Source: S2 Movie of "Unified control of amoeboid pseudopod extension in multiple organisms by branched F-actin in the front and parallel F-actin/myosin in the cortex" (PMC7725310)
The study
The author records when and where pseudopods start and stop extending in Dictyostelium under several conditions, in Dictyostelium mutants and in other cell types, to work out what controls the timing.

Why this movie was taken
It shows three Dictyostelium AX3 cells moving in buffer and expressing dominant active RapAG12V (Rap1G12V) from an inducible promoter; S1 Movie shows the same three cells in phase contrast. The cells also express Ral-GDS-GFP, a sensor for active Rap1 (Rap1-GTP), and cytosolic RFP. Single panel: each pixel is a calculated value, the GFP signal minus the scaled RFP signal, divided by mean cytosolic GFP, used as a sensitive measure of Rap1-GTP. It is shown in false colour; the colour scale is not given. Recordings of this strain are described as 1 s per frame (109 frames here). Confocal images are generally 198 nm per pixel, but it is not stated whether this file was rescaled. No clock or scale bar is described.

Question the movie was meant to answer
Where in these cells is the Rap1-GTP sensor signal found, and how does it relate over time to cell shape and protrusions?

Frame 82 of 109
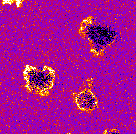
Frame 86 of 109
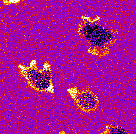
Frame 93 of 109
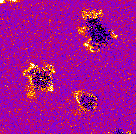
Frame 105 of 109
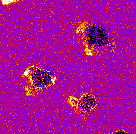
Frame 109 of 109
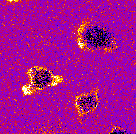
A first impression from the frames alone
Both ends of the axis switch off together and the flanks take over at about a right angle. Seen in frames: at 90 the cell has a broad front at the edge away from its neighbours and a cap at the opposite end. At 93 buds are also labelled on both flanks. By 96 both axial fronts are largely depleted of sensor, while one flank carries a lobe and the other a small labelled process. One flank then wins (99-102). The notes follow only the broad front and the buds, not the near-joint loss of both ends. Inference: distant fronts, elsewhere apparently independent, may share a clock, limiting pool or tension state, so activity flips to the axis they had not used.

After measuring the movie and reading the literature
Two cell fronts fading together: probably coincidence
In one of three amoebae, two roughly opposite protrusions lost their active-Rap1 signal within about a frame of each other while side protrusions were already growing; pooled over the three cells such pairings are no commoner than chance, though that one cell leans towards an excess.

No test here can address cause: three cells, no control strain, no perturbation. The claim kept is narrow: one near-joint fade, 1 event in 1 of 3 cells, with chance as the likeliest account.

Dictyostelium cells with permanently active Rap1 often hold several protrusions at once. The first reader saw one cell lose Rap1 signal at both ends while two flanks lit up, and proposed a shared clock, pool or tension state.

The scene is real. In phase, a broad ruffled upper front smooths and withdraws, the lower edge smooths, and two flank protrusions grow. Upper signal falls from 12,076 to 1,738 units between f94 and f97, and the lower sector from 11,450 at f88 to 2,385 at f95.

The choreography is looser than described. The lower cap fades in pieces: its right half at f90.4, as that lobe blurs out of focus, its left half at f94.3; the upper front at f95.1. At 4 s per frame these gaps are about 19 s and 3 s. Both flanks were rising at f91-93, had been used together earlier, and total signal nearly halved, so activity was not simply handed over.

Is joint loss commoner than chance? Opposite sectors are positively correlated beyond the null in 0 of 3 cells, although a 10-20% planted mirror moves the measure. End-times coincide at chance (p=0.46). Joint falls pooled over three cells are ordinary (p about 0.3), in a test that detects a 20% mirror but barely 10%.

One result goes the other way. In this cell alone, joint falls at 140-180 degrees exceed shuffles (118 vs 74 at the stricter threshold), and the lean remains without the named event (p=0.086). It disappears in 2-3 frame windows, is absent in 2 of 3 cells, and has corrected p=0.15. Coexisting fronts also tend to sit far apart, which shuffling ignores. I therefore keep 80% for coincidence and 10% for shared stopping.

The source paper offers the ordinary account: across 16 strains, growth time and size do not depend on other extending pseudopods, and 40 wild-type pairs stopped within one frame. Rap1G12V weakens inhibition of starting, so side protrusions can begin while ends are active. De novo pseudopods arise near 100 degrees on average. What remains new is one Rap1-sensor example in this strain. Many cells, tip tracks and a perturbed front would be needed to test coupling.

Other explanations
(1) A shared clock, limiting pool or tension state stops opposite fronts together (about 10%). For: 0.8-frame offset of top and lower-left; the excess at 140-180 degrees in this 1 of 3 cells. Against: no positive opposite correlation in 0 of 3 cells, the other two cells below or at expectation (50 vs about 59; 68 vs about 101), corrected p=0.15, staggered lower cap; flanks rise while the top is strong and total signal then halves, against simple handover of a fixed pool. Mechanism untested.
(2) Regular alternation between perpendicular axes (about 3%). For: in the upper cell sectors 90 degrees apart are slightly anticorrelated at lag 0 (-0.125, null lower bound -0.085) and positive near 8 frames (0.15). Against: the two-fold axis autocorrelation stays within its null (trough -0.11, 5-95% -0.30 to 0.10; lag 15-24 peak -0.03), and the axis wanders.
(3) Focus or height change (about 5% as the whole explanation; likely for the lower-right lobe). For: that lobe blurs from about f90. Against: top and lower-left stay visible in phase while their outlines change, with no focus step.
(4) One global excitability drop (about 2%). For: total rim signal also falls after each of the joint-fall clusters in this cell (32,862 to 17,757; 22,894 to 18,778; 23,508 to 18,504; 27,202 to 17,805; 26,436 to 16,529 over 4 frames), partly by construction. Against: at f94-97 the left lobe stays strong.

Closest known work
Nearest: PMC7725310 (source; opened). Same: near-simultaneous stop of two pseudopods, and the Rap1G12V strain. Differs: paired stops were analysed in wild type only, from outlines; what is left as new is one example in a Rap1G12V cell, seen with the Rap1 sensor.
PMC2668753 (opened by passages): de novo pseudopods arise about 8 um away at a mean angle near 100 degrees, so a side bud at a right angle is ordinary; no Rap1 sensor.
PMC3310873 (opened by passages): model with local inhibition limiting lifetime and a global inhibitor of new starts; weaker global inhibition gives simultaneous bursts; no paired stop in the passages read.
PMC7465517 (opened by passages): Rap1G12V cells extend multiple pseudopods in all directions.
PMC8666840 (opened by passages): pseudopods protrude and retract; oscillatory cells spread and contract all round; here one lobe persists.
PMC10553818 (opened by passages): neutrophil-like cells; local negative feedback destabilises fronts; no action at a distance under latrunculin.
PMC13279283 (not opened, abstract only): tension-mediated Rac-Rho activation; a lead only.

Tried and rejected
Opposite and adjacent sector correlation with time-shift nulls and planted controls: no positive opposite coupling; the left cell's -0.139 at 180 degrees is slightly below its null. Event end-times: chance, without a planted control. Joint-fall count with planted control, window and threshold scan, leave-event-out, separation split and family-wise correction: pooled chance, one-cell excess not significant when corrected. Axis alternation: inside null, without a planted control. Global focus step: rejected.
Limits: joint-fall counts are overlapping sector pairs and frames, not independent events; sector sums depend on the fitted centre and phase mask, which includes debris in some frames, so a fixed-centre measure was added. Total-signal autocorrelation troughs may come from detrending; no oscillation is claimed.

